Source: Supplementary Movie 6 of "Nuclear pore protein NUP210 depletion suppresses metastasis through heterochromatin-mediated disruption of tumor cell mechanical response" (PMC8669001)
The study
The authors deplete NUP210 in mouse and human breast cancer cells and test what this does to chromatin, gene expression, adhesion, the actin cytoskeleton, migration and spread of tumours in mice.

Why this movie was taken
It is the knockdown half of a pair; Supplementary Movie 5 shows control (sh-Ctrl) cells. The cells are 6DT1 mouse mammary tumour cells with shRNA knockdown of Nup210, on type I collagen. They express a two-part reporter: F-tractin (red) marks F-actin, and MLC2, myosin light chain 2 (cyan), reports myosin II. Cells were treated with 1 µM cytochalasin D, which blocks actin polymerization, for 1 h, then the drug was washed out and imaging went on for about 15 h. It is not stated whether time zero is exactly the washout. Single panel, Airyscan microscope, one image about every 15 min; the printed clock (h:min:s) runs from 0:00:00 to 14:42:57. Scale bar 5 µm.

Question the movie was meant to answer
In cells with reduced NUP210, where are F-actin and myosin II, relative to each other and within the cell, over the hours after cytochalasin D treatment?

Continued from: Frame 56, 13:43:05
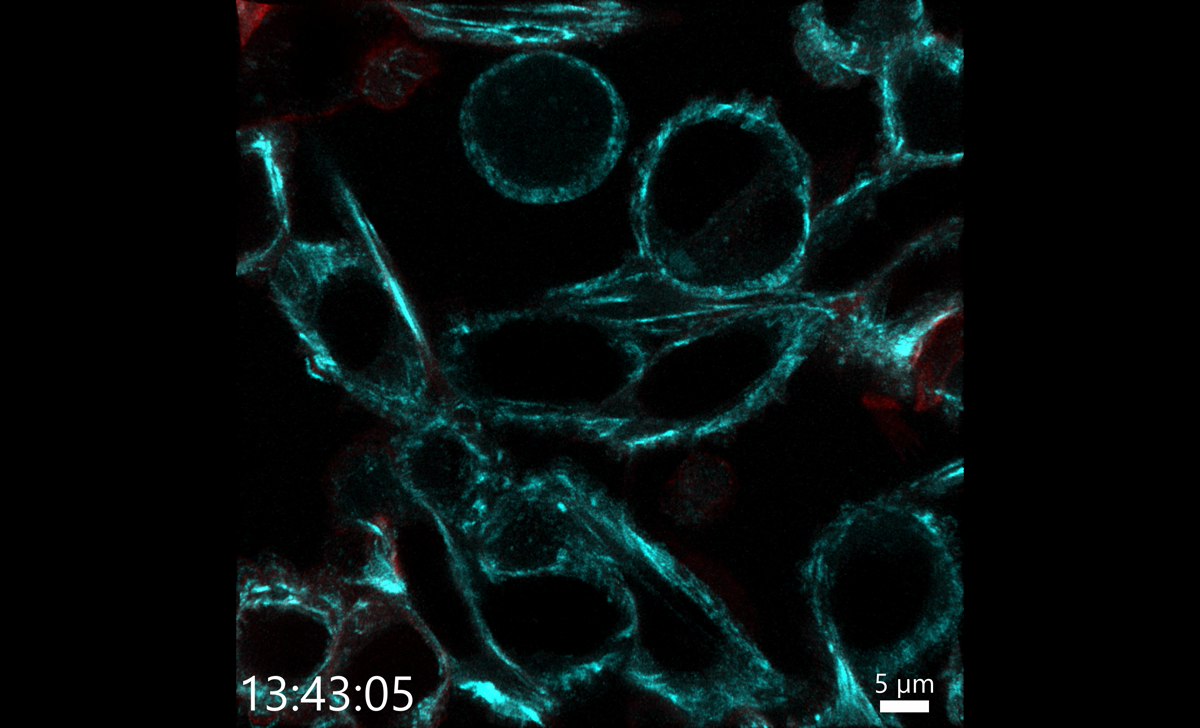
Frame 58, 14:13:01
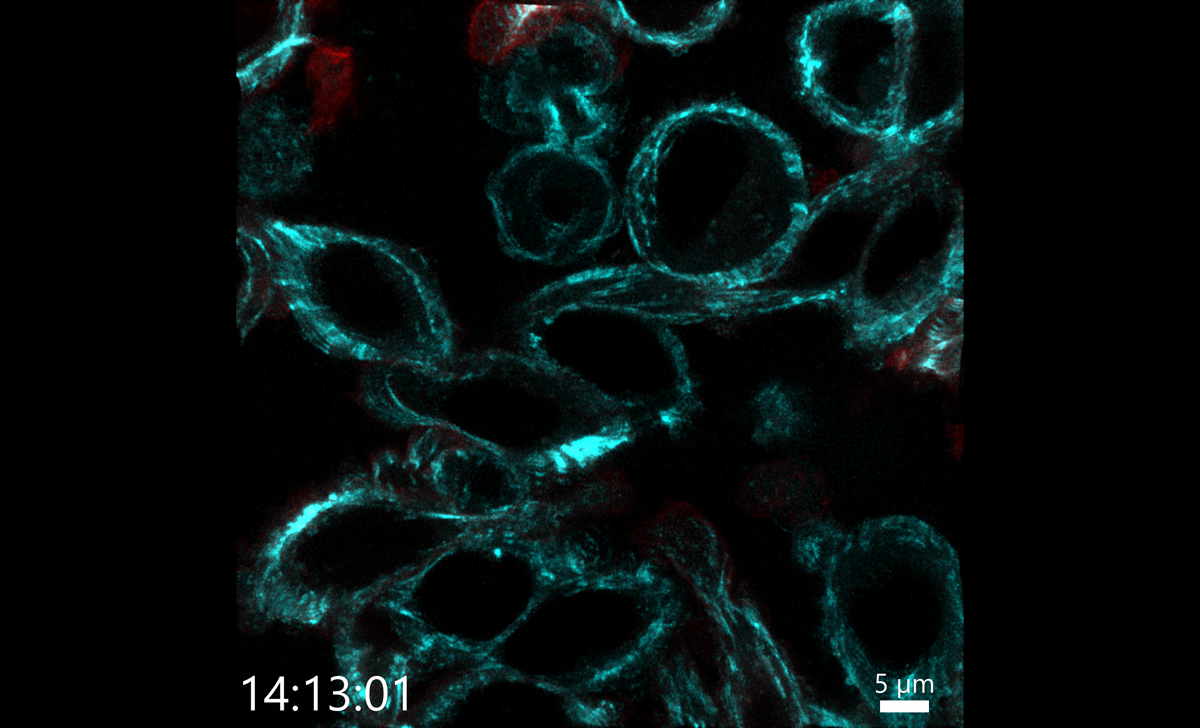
A second knockdown cell divides, confirming that the smooth disc was mitotic. By 13:58 it has lengthened, with MLC2 stronger along its flanks than at its dim lower end, as expected when anaphase signals bias myosin II toward the equator. By 14:13 two bodies are joined by a narrow neck flanked by dense MLC2 bars, probably a late contractile ring in section. A faint inner ring with a dark centre in the lower daughter may be a reforming nucleus. The former teardrop beside it still shows no furrow.

Non-dividing cells keep exchanging anchorage. The upper-left cell leaves the cluster and rounds into an even MLC2 ring by 13:58, then tapers again, with bundles at its point and a new contact with the oval pair. That pair slides past itself; its left cell elongates and builds a very dense MLC2 bar at one end, probably a newly loaded foothold. A small cluster cell extends F-tractin-edged ruffles, with MLC2 striping their bases.

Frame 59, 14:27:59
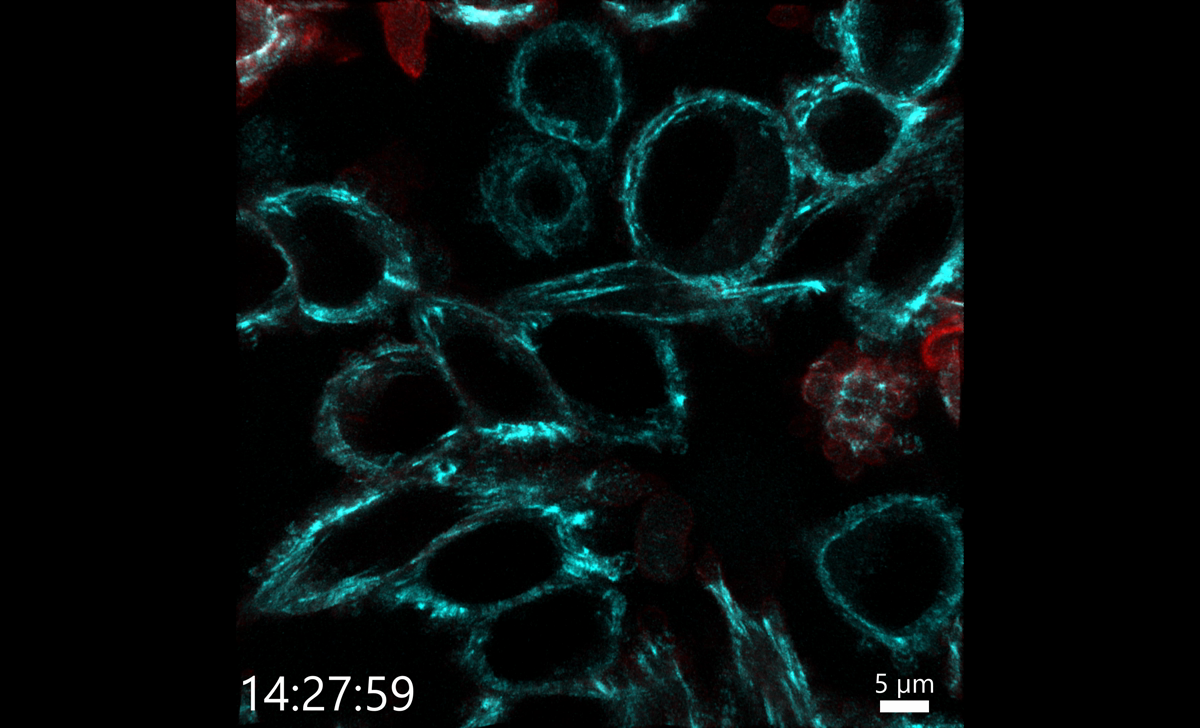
The second dividing cell has finished cleaving as far as this plane shows, and its daughters are dismantling the furrow's myosin. The dense MLC2 bars at the neck are gone. The upper daughter now has a closed cortex and a dark centre, while the lower shows an inner MLC2 ring around a small dark core, probably a re-forming nucleus in a still-rounded cell. A thin midbody bridge cannot be excluded.

In the oval pair, the left cell shortens and turns upright, keeping its dense MLC2 bar at one end, so that foothold probably still bears load. Beside it appears a round cell with a broad MLC2 band, probably the small ruffled cell after its body followed those ruffles.

Below, a process whose broad, F-tractin-edged bulb stood ahead of its MLC2 bundles at 14:13 has drawn back about 5 µm to a thin tip, with the bundles almost at the end, so that protrusion did not hold.

Near the right edge, a strongly F-tractin-labelled cell is covered in rounded blebs, with F-tractin along their rims and MLC2 between and beneath them. Cortical contraction probably drives this; detachment or early apoptosis could explain it, and one frame cannot decide.

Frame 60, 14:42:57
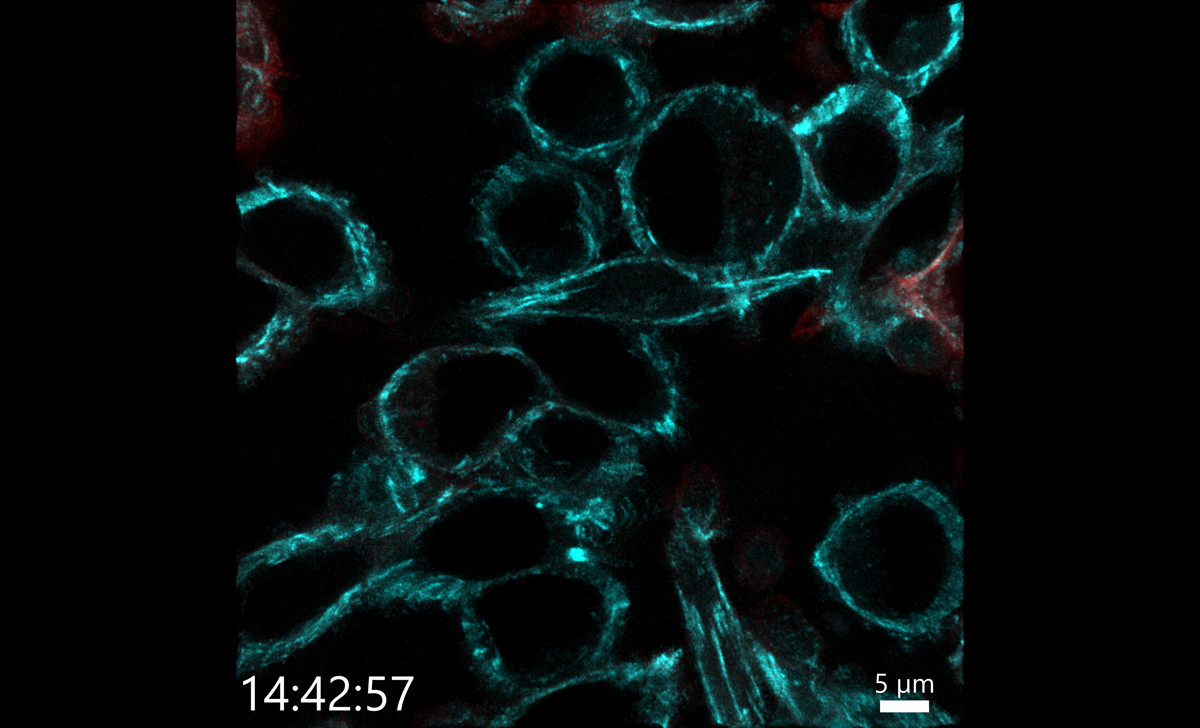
The knockdown cells end the recording still exchanging places, with myosin II following each temporary foothold rather than settling into one pattern. In the oval pair's group, the round cell, recognisable by its small F-tractin streak, pushes into the upright cell's place, leaving striped MLC2 bundles by its rear. The dense MLC2 bar is gone, so that foothold did not last; a small profile below is probably the displaced cell, partly out of plane.

The lower process re-extends about 8 µm in 15 min behind a new F-tractin-edged, MLC2-poor cap, with MLC2 banding its neck and bundled along its shaft. Actin-first extension therefore persists.

Both daughters now show broad dark centres and closed cortices, supporting nuclear re-formation and interphase re-entry. The former teardrop, as since about 12:58, shows one large dark area with diffuse MLC2 in its other half, so a second nucleus has turned out of plane or was never there. The blebbing cell has left view, so its fate stays unknown.

Control cells in the companion movie also carry F-tractin-rich, MLC2-poor ruffles, so that layout is not particular to the knockdown. They mostly stay broadly spread, with MLC2 in long straight bundles and concave arcs, where these cells often round into MLC2 rings. One field of each, perhaps cut at different heights, cannot attribute this to NUP210 loss.

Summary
These Nup210-knockdown cells move by coupling actin-led protrusion to myosin II contraction. At 0:00, MLC2 already formed cortical bands and end bundles, with fainter F-tractin in a bleb-like fringe outside. Cells were changing shape within 30 min, and by 1:30 they were protruding and relocating. The later pattern was a cycle, with no steady return to one shape. F-actin-rich edges extended, MLC2 bundles formed behind them, and cells then anchored, stretched, released and rounded, often within 15–30 min (long bundles and even rings coexist at 3:29). Adhesions are unlabelled, so anchorage and release are inferred. From about 6:30 to 11:43 one cell threaded a long, MLC2-flanked process between neighbours, retreating more than once, and its body appeared to follow. Myosin II also supported division: one cell, smooth and disc-like by 9:58, furrowed at 10:28, and a second, disc-like from about 12:58, cleaved by 14:13; dark centres, probably re-formed nuclei, were broad in both of its daughters at 14:42. Repositioning continued to the end.

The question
Largely answered for this plane. MLC2 lies mostly at the cell periphery: in cortical rings, along taut edges, in tapered feet and at some contacts, with little over the dark, probably nuclear, centres (0:00, 3:29, 10:13, 14:42). F-actin overlaps it in the cortex of strongly labelled cells and extends beyond it in blebs, lobes and tips (0:00; the capped process at 14:42). Myosin shifts between bundles and rings throughout. F-tractin falls to about a quarter of its starting strength relative to MLC2 by 4:14, and to a similar degree in the control, while newly arriving cells are bright; this points to bleaching, so F-actin cannot be mapped fully in older cells. In the companion control, cells are mostly broadly spread, with MLC2 in long straight bundles across bodies and in concave arcs, and they form rings much less often. That suggests a shift toward rounded, cortical myosin in the knockdown, but one field per condition, no pre-drug frame and possibly different section heights leave drug and NUP210 effects unassigned.

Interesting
1. The former teardrop kept two dark areas inside one cortex without furrowing from 2:14 to about 12:43, which could mean cytochalasin-induced binucleation. Confidence is low to moderate: only one area was visible at 1:59 and again from 12:58, when diffuse MLC2 filled the other half, so a lobed nucleus or changing plane is possible. A DNA label with z-stacks, followed from before treatment, would test it.

2. The passing cell advanced, withdrew and returned broader before its body crossed (7:13–11:43). Narrow dark regions suggest nuclear squeezing, so nuclear deformability could limit passage. I am fairly confident of the passage, but not of the squeezing or any NUP210 link. Labelled nuclei in microchannels, comparing control, knockdown and rescued cells, would test this.

3. Actin-rich edges lack matching MLC2, including a dense F-tractin strip at 12:43 that was gone by 13:13. They could be polymerizing fronts or blebs before myosin recruitment. The separation is clear in bright cells but also occurs at control-cell edges, so it is probably general; its cause is uncertain. Faster imaging with a membrane marker and Arp2/3, formin or myosin inhibitors would distinguish fronts from blebs.

